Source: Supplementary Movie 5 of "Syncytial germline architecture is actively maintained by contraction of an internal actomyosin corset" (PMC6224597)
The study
The authors examine the syncytial germline of living, levamisole-immobilised adult C. elegans hermaphrodites, in which germ cells open through rachis bridges into a shared central cytoplasm, the rachis. They use laser cuts, genetic and drug perturbations and modelling to ask what mechanical forces act there.

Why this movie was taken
It compares two kinds of ultraviolet laser cut at the rachis surface in the distal gonad, with no RNAi or drug treatment described. GFP::ANI-2 (green) marks the rachis surface and is enriched around rachis bridges; mCherry::PH (magenta) marks membranes. Two panels, unlabelled: from the caption order and cut shapes, left should be a point cut made between rachis bridges, and right a line cut (about 9 µm) perpendicular to the distal-proximal axis. Confocal images, 1 frame per second; the printed clock runs from 0 to 49 s. The exact frame of each cut is not stated. Scale bar 5 µm.

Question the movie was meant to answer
What, if anything, happens to the rachis surface around each cut, in which directions and how fast, and do the two cuts differ?

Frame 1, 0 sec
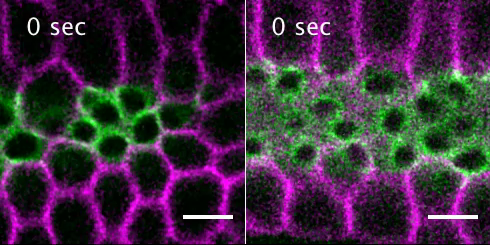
Germ cells in the distal gonad form one syncytium, each opening through a rachis bridge into a shared central cytoplasm. The membrane and cortex between bridges form the rachis surface, a sheet lining that core. From other work, this cortex contains actomyosin, and ANI-2, a short anillin lacking the actin- and myosin-binding regions of canonical anillin, helps keep bridges stable and open. Shared cytoplasm lets germ cells exchange material and feed growing oocytes.

If the surface is under tension, cutting it should make the flanks recoil, with initial speed reflecting tension relative to drag. A point cut can reveal pull in several directions, whereas a line cut across the gonad axis mainly releases pull along it. Little opening would suggest low tension or a failed cut.

At this moment the surface looks intact, with no evident gap in either gonad. GFP::ANI-2 rings the dark bridge openings, roughly 2–3 µm wide. The point-cut gonad shows a tight cluster of bridges amid mCherry::PH-outlined germ cells, probably because the optical plane only grazes the curved rachis. The line-cut gonad exposes a broader sheet, with about a dozen bridges separated by weaker mixed ANI-2 and membrane signal. A single frame shows this architecture but cannot reveal its tension.

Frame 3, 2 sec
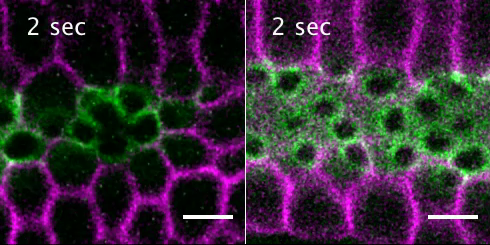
Between 1 and 2 s, the point cut evidently hits the rachis surface where several bridges meet. The partition there loses its GFP::ANI-2 signal over roughly 2–3 µm, so the upper, lower and right-hand openings now run together into one dark, lobed space, while the outer parts of their rims persist. The bridges stood separate at 1 s, so this took no more than a second.

The flanks have barely moved: the outer rims sit almost where they were, without clear spreading in any direction. This is probably the direct damage, before much recoil. Bleaching could also remove the signal without opening the cortex, and ANI-2 has dimmed on nearby rims too. Outward movement of the surviving rims over the next seconds would show that a surface under tension was severed.

The line-cut gonad still has a continuous surface with its bridges in place, so its cut has probably not yet been made, and it gives a short uncut baseline.

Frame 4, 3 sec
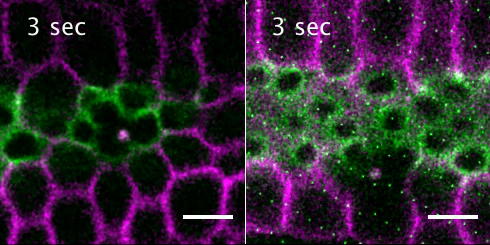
The line-cut gonad now takes its first visible damage, at the lower edge of its rachis surface. Between 2 and 3 s, GFP::ANI-2 and mCherry::PH disappear from a patch roughly 4–5 µm across. The lower rim of one bridge is lost, along with the membrane front separating the rachis from the germ cell beneath, so bridge, cortex and cell interior run into one dark space. Scattered bright specks probably mean the laser is still firing, so the line may be unfinished.

Bridges above and beside this patch have scarcely moved, and the germ cell's side walls keep their spacing despite dimming near the patch. This is therefore mostly loss of labelled material, by ablation or bleaching, without clear recoil yet.

In the point-cut gonad the merged opening begins to spread. Its upper and lower margins each shift outward by about 0.1–0.2 µm across the gonad axis within this second, while more distant germ cells stay put. The step is small but opposite on the two sides, as expected if tensed cortex was severed. A roughly 1 µm spot with strong mCherry::PH signal appears inside the opening, with a fainter counterpart in the line cut, probably membrane debris or laser-induced fluorescence.

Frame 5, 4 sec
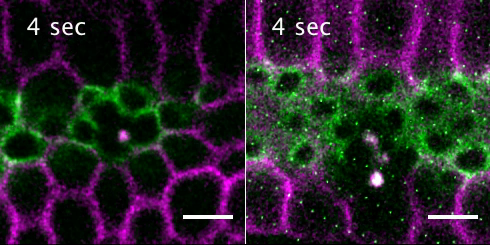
The line cut now reaches from the lower edge of the rachis surface well into the sheet, which supports the earlier idea that it was unfinished at 3 s. GFP::ANI-2 and membrane signal are lost or dimmed in a band several µm wide, and the bridge that had lost its lower rim now also loses much of its upper and right-hand rim. Spots carrying both markers' signals line up over about 4 µm across the gonad axis, and the lowest is now intense. They probably mark laser-hit sites, as damaged or autofluorescent material.

Near bridges on the left flank have not moved, and those on the right have shifted by only about 0.1 µm, too little to call recoil. The sheet has lost material without clearly parting, and bleaching may exaggerate the gap.

The point-cut opening is now about 0.3 µm wider across the gonad axis than just after the hit, with almost all of that gained by 3 s. A quick first step followed by slower movement suits a tensed sheet relaxing against drag, although the displacement is small.

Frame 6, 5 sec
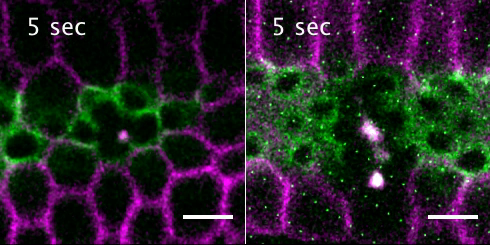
The line cut now spans almost the whole width of the rachis surface. Its faint new damage spot and the brighter ones below it together mark a path about 8 µm long, close to the intended 9 µm. GFP::ANI-2 and membrane signal have also disappeared from the upper sheet, where the uppermost bridge near the cut loses much of its lower-left rim, and the dark band is now nearly continuous across the gonad axis.

Bridges nearest the cut on its two sides now sit about 0.2 µm farther from it than before, in opposite directions, several times the roughly 0.03 µm jitter before the cut. Farther bridges mostly move less. This is the start of axial recoil, under way before the laser has finished. Most of the apparent widening is still lost label from ablation or bleaching.

The point-cut opening, 3 s after the hit, keeps the roughly 0.3 µm it gained across the gonad axis. The small bridges beside it stay open, with dark lumens.

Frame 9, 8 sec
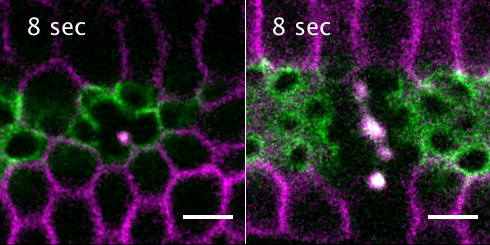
The line cut is now complete, and the rachis surface is recoiling from it on both sides. A fourth damage spot at its upper end brings the path to about 9 µm, and the laser speckle stops after 5 s. Bridges nearest the cut have retreated along the gonad axis by about 0.7 µm on the left flank and 0.5 µm on the right. They part fastest between 5 and 6 s, at roughly 0.5 µm/s for the two flanks together, then at about 0.2 µm/s. Bridges farther from the cut move only about 0.2–0.3 µm. Because intact bridges move in opposite directions, neither bleaching nor drift of the whole gonad can explain this.

A fast start that slows and fades with distance fits a sheet under axial tension relaxing against viscous drag and its attachment to germ cells. The tension is probably actomyosin-based, since rachis recoil is faster in gonads with more active myosin (PMC10112912), though this movie does not test that. The dark band, about 6 µm wide, still consists mostly of lost label, so its width overstates the recoil.

The point-cut opening has widened too, by about 0.4 µm across the gonad axis 6 s after the hit, but hardly along it.

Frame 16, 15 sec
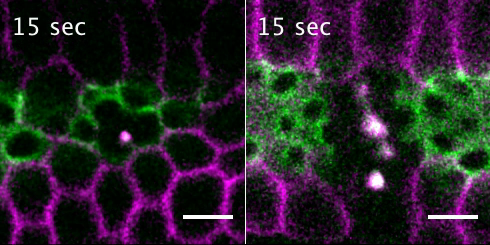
The line-cut rachis surface has passed its fast recoil and now creeps, still on both sides. Over these 7 s the bridges nearest the cut retreat by about another 0.3 µm on each flank, so the flanks part at just under 0.1 µm/s, compared with about 0.5 µm/s at first. The laser-damage spots hold their places between them, so the whole gonad is not simply drifting. The slowing suggests that released tension is being spent against viscous drag and balanced by attached germ cells.

The two labels now behave differently. GFP::ANI-2 does not return to the band, whereas mCherry::PH recovers partly along its margins, and a faint membrane arc reappears across the germ-cell front at the band's upper end. Much of the margin is therefore probably bleached but surviving membrane, resupplied by lateral diffusion, while parts of the band's interior stay empty. Missing ANI-2 alone cannot show a hole, because other work found no recovery of GFP::ANI-2 after bleaching (PMC6467243).

The point-cut opening keeps widening slowly, to about 0.5–0.6 µm beyond its initial width across the gonad axis. The wall it shares with the bridge above moves outward, narrowing that bridge. The surrounding germ cells hold their outlines, which argues against focus drift.

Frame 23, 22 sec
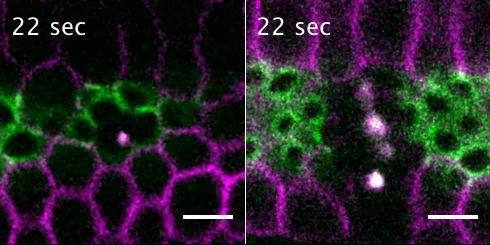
The line-cut surface is still creeping apart, but more slowly, about 17 s after the cut was completed. Bridges next to the cut retreat by roughly another 0.15 µm on each flank over these 7 s, so the flanks part at about 0.04 µm/s, half the previous rate. They now sit about 2.1 µm farther apart than before the cut. This smooth decay suggests that the pull left in each flank is being balanced by elastic resistance and by the attached germ cells.

The flanks do not close back in, and GFP::ANI-2 neither refills the band nor gathers at the cut margins beyond what the flanks show, so there is no sign of a contractile repair response. The mCherry::PH arc across the germ-cell front at the upper end of the cut is now clearer.

The point-cut opening continues to widen slightly across the gonad axis, mainly because its upper margin presses into the bridge above. Distances between more distant germ cells do not change, so this is local movement. It remains much smaller than the parting of the line-cut flanks.

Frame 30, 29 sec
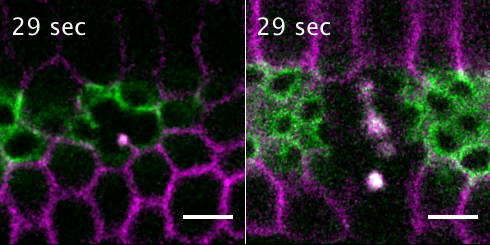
The line-cut rachis surface has almost settled. Bridges on both sides of the gap retreat by only about 0.1 µm each over 7 s, close to their jitter but in the same directions as before, and neither flank closes in. Most of the released tension is therefore probably balanced now by elastic resistance and attachment to the germ cells.

At the upper end of the cut, the mCherry::PH arc now runs clearly across the inner end of a germ cell, between its side walls. It was lost during the cut and has come back gradually, while GFP::ANI-2 has not. Probe diffusing back into bleached membrane is the simplest explanation, but membrane resealing across a damaged cell front would look similar. Without ANI-2 accumulation along the arc, contractile repair remains unsupported.

The point-cut opening is now about 0.5–0.8 µm wider across the gonad axis than just after the hit 27 s ago. The bridge above it is visibly flattened by their shared wall, but its lumen stays dark and open.

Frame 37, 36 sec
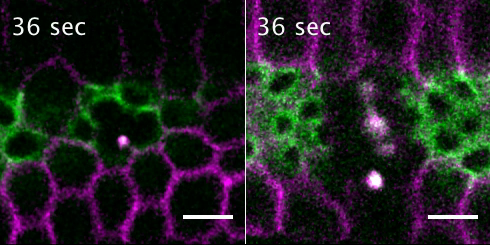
The line-cut rachis surface is nearly at rest about 31 s after the cut was completed. Bridges on the two flanks gain only about 0.1 µm each, at most, over these 7 s, and show no movement back towards the cut. Without continued retreat, what remains of the axial pull is probably balanced by the attached germ cells and the sheet's own elasticity. The band still does not refill with GFP::ANI-2, and its margins do not gather into a brighter rim, so neither resupply nor contractile closure is evident.

The mCherry::PH arc at the upper end of the cut persists. It looks patchy in single noisy frames but stays continuous when neighbouring frames are considered together, so a labelled membrane does cross that germ-cell front. Whether it is recovered or newly sealed membrane cannot be told from this movie.

The point-cut opening keeps its lobed outline and most of its earlier widening 34 s after the hit, with the bridge above still flattened against it.

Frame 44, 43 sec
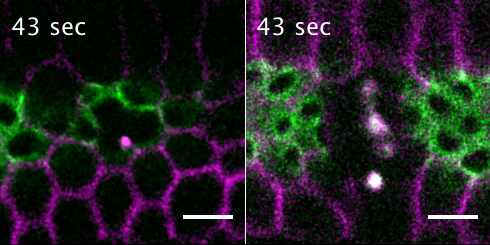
The line-cut rachis surface stays parted and mechanically quiet, about 38 s after the cut was completed. Bridges on both flanks keep their spacing to within about 0.1 µm and neither retreat nor return, so the sheet has probably settled into a new balance with its attached germ cells. GFP::ANI-2 neither refills the band nor concentrates along its margins. The mCherry::PH arc at the upper end remains in place, without telling recovered from resealed membrane.

In the point-cut gonad, the bridge above the opening stays compressed. The rim it shares with the opening is bright and has moved outward, while its outer rim has dimmed and stays nearly in place, so the bridge is narrowed rather than merely out of focus. Its lumen still looks dark when neighbouring frames are considered together, so it has not closed. The opening may still be spreading very slowly across the gonad axis 41 s after the hit, but the change over these 7 s is at most about 0.1 µm and near the noise.

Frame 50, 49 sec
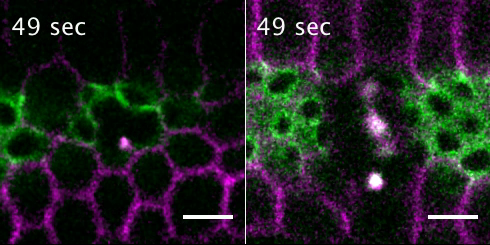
The line-cut rachis surface ends the movie parted and at rest, about 44 s after the cut was completed. Bridges on both flanks stay within about 0.1 µm of their 43 s positions, and GFP::ANI-2 neither refills the band nor gathers at its margins, so the movie shows no contractile closure.

In the point-cut gonad, the opening also holds its shape, and the bridge above stays narrowed by the displaced wall between them; small changes in its lumen signal are no larger than frame-to-frame noise.

Across the movie, cutting across the gonad releases a fast, then slowing, axial recoil, about 1.4 µm in the nearest left-flank bridges and 1.1 µm on the right, or 2.5 µm in all. Half of this comes within about 5 s of the cut's completion and most by 22 s. This supports axial tension in the surface. The point cut also recoils, but less: its margins separate by about 0.7–0.9 µm across the gonad axis, with roughly a third in the first two seconds, and by only a few tenths of a µm along it. A surface under tension across the axis would do this. The smaller total does not show lower tension, because a small hole leaves neighbouring rims to carry load, and the first movement could be hidden by the ablation itself.

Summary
Germ cells of the distal gonad open through bridges in the rachis surface, a cortex-lined sheet around their shared cytoplasm. From other work this cortex contains contractile actomyosin (PMC10112912), so it could pull on bridges and attached cells. Between 1 and 2 s, the point cut removes partitions and merges three bridges into one opening, which then widens by about 0.7–0.9 µm across the gonad axis by 49 s, pressing into the bridge above. From 3 to about 5 s, the line cut removes GFP::ANI-2 and membrane signal across the sheet. Both flanks then retreat along the gonad axis, fastest between 5 and 6 s. Nearby bridges end about 1.4 µm away on the left and 1.1 µm on the right, with 70% of their separation gained by 15 s, about 90% by 29 s and almost none after 36 s. Membrane label partly returns at the band's margins, but GFP::ANI-2 does not and the flanks do not close, consistent with a tense surface relaxing against drag and attachments.

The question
The surface opens after both cuts. After the line cut, the flanks part along the distal-proximal axis at about 0.5 µm/s at first (5–6 s), 0.09 µm/s from 8 to 15 s and 0.04 µm/s from 15 to 22 s. After the point cut, the margins separate by about 0.3 µm in the first second or two (2–4 s), then slowly, mainly across the axis and by only a few tenths of a µm along it. Both responses support tension in the surface. The cuts differ in total opening, about 2.5 against 0.7–0.9 µm, and in direction, but they also differ in size and damage, and one gonad each cannot compare tension. The study's own supplement, measuring 15 gonads per cut type, reports the same initial recoil, about 0.7 µm/s, for both. Bleaching exaggerates the line-cut gap: the band reaches about 8.5 µm, far more than the bridges move.

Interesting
Germ-cell side walls tilt after the line cut: beside the gap, rachis-facing ends shift about 1 µm away from it on both sides, while bases move about 0.7 µm on the left and 0.3 µm on the right (0, 29 and 49 s). The rachis surface may transmit force into germ cells. Fairly sure of the tilt, less of the cause; three-dimensional imaging after cuts, or severing the walls first, would test it.

Flanking bridges crowd together, as those near the cut move up to about 0.3–0.7 µm farther than those behind them (0 and 49 s). The sheet may shorten elastically as tension is released, or contract actively. Moderately sure; strain mapping with and without myosin inhibition would separate these.

The bridge above the point-cut opening is flattened as their shared wall moves outward by about 0.6–0.7 µm (2–49 s), while its outer rim stays nearly in place. Unequal pull on that wall, once the cut side is released, could do this. Moderately sure, because more distant germ cells keep their positions; z-stacks and a myosin reporter, with uncut controls, would test it.

